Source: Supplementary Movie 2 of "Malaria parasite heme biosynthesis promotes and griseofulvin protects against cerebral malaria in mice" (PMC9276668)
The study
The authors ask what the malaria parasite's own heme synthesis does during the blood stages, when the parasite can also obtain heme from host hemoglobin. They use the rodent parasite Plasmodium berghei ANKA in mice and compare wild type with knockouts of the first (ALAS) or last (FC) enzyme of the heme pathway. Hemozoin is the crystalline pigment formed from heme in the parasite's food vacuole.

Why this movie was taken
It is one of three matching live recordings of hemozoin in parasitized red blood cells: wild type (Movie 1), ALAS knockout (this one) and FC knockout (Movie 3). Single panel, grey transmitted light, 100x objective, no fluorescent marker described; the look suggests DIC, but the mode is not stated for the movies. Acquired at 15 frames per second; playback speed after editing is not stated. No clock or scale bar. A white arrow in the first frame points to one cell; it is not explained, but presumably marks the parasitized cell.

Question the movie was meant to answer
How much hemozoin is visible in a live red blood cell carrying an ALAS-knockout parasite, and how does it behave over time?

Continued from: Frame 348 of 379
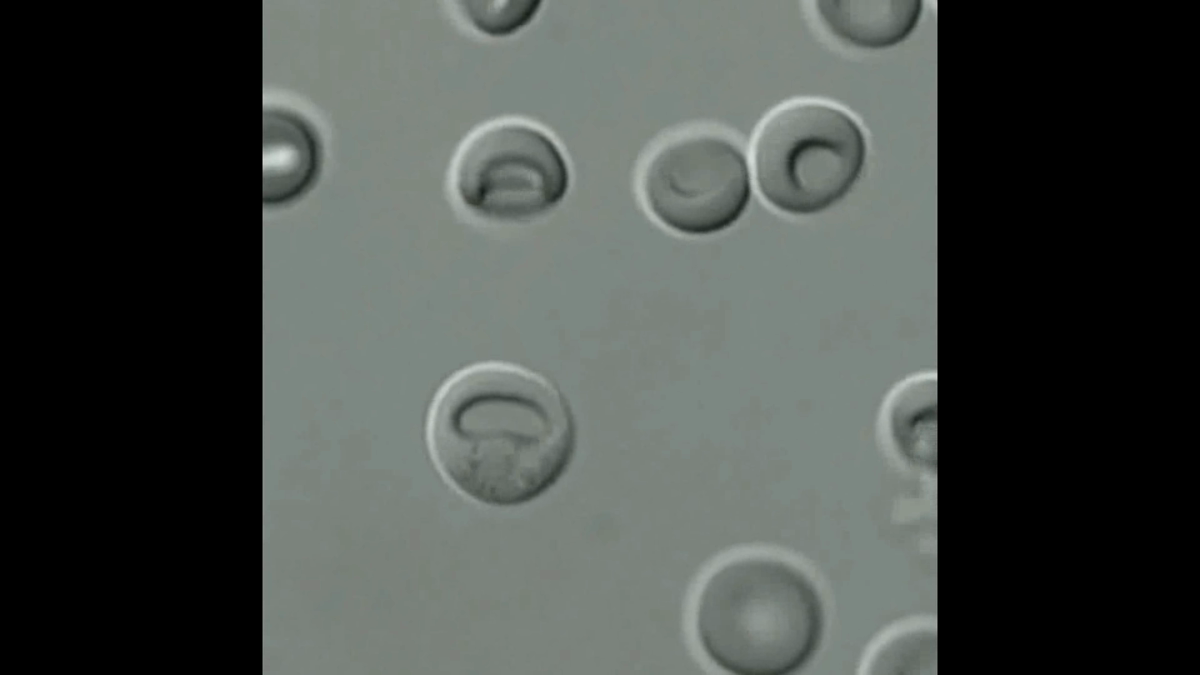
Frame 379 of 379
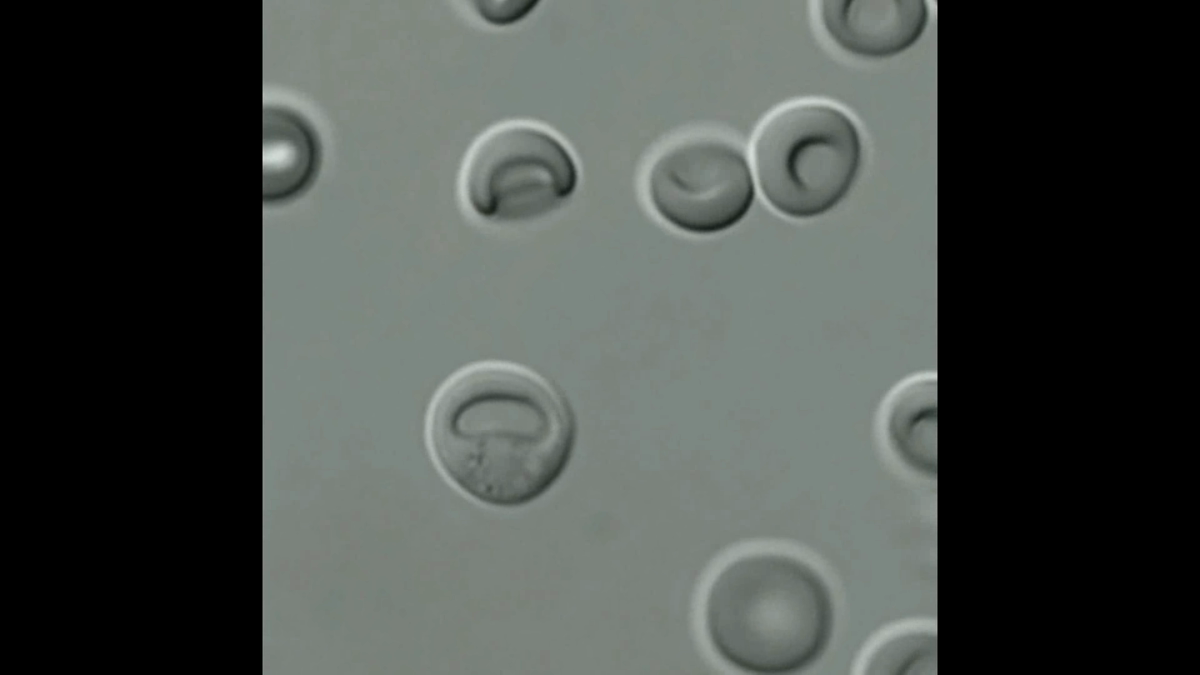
The ALAS-knockout parasite ends the movie with its hemozoin still in fine, separate grains. Over the last 1.2 seconds or so, the soft scatter resolves within the first half into a few distinct dots on the flank below one end of the curved zone, the darkest about midway; by the end a close pair remains there, with one or two dots at the far edge and a smoother middle. The zone's outline stays visible though its lower border thins, so local crystal jiggling probably contributes, but slight tilt or focus remains possible.

Across about 15 seconds at the recorded rate, no grain is seen crossing the parasite and no large tumbling mass appears, which fits several small digestive vesicles. The grain pattern mostly reshuffles within about half a second while the curved zone in the same host hardly changes, so whole-cell drift alone cannot explain it. Hemozoin can therefore form without ALAS, presumably from hemoglobin heme, but whether less forms needs the wild-type comparison.

The nearest uninfected cell now resembles a horseshoe, its thick rim ending in two rounded lobes around a paler gap. That suggests a tilted, cup-shaped cell, so my two-dimple reading of its nested arcs is less certain. The infected cell's curved zone remains unidentified.

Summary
The parasite digests host hemoglobin and locks the released heme into hemozoin. Without ALAS it cannot start its own heme synthesis, yet it holds pigment throughout, presumably made mainly from hemoglobin heme. The file repeats images; at the recorded 15 images per second it lasts about 15 s, too short for visible pigment growth, so it shows the state and motion of existing crystals.

At the start, half a dozen or more fine grains lie around the granular area I read as the parasite. One grain near the curved zone fades by about 3.9 s, and a compact dot is back there by 4.3 s and shifts inward. Grains sharpen together near 8.4 s. A dark grain emerges near 10.9 s, just before a shared focus shift, and fades near 11.6 s while most rims stay steady. A second shared focus shift near 12 s brings other grains into view. They end as separate dots. No grain is seen crossing the parasite, joining a central mass or leaving. The uninfected cells drift and tilt; two meet near 9.2–9.5 s and stay together, which needs no active adhesion.

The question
The movie shows that this ALAS-knockout parasite contains hemozoin: about four to eight distinct tiny grains in most images, a minimum because each focal plane misses some. The crystals stay dispersed. Their pattern mostly reshuffles within half a second while the curved zone of the same host hardly changes, and one grain comes and goes between focus shifts. Short-range crystal motion is therefore likely, although tilt and two shared focus changes (frames 281 and 301) add to it. There is no vigorous tumbling of one mass.

Beside the matching wild-type recording, this parasite is clearly paler: dark grains cover roughly 3% of its area, against about a quarter in the wild-type parasite and about 4% in the FC knockout. This fits a reduced load in both knockouts. But it is one cell each, the recordings differ in brightness, and the wild-type parasite may be older. Many stage-matched parasites are needed.

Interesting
1. The grains stay apart and come into view at different focus settings, which suggests several digestive compartments. In other work, P. berghei makes small digestive vesicles that fuse only at the end of growth (PMC7368307). The wild-type movie shows scattered grains too, so the scatter does not depend on losing ALAS. Live z-stacks with a vesicle-membrane marker could test whether each grain has its own compartment.

2. A smooth, bean-shaped zone persists beside the granular area, its border fading with tilt and focus. It could be the host's dimple pushed aside or a parasite compartment. Tilting uninfected cells show similar arches, and the wild-type and FC-knockout infected cells also have a smooth curved zone beside the parasite. This favours a feature of the infected host rather than an effect of ALAS loss. Labelling host membrane and parasite cytoplasm separately, in three dimensions, would decide.

3. The host is larger than most neighbours, though one uninfected cell is similar in size, so it may be a reticulocyte. In other work, mouse reticulocytes still contain host ALAS and FC, and P. berghei imports later host enzymes of the pathway (PMC3731253), which might help a knockout parasite make some heme. This is a guess from one cell. CD71 or residual-RNA staining, with pigment compared between knockouts in young and mature hosts, could test it.

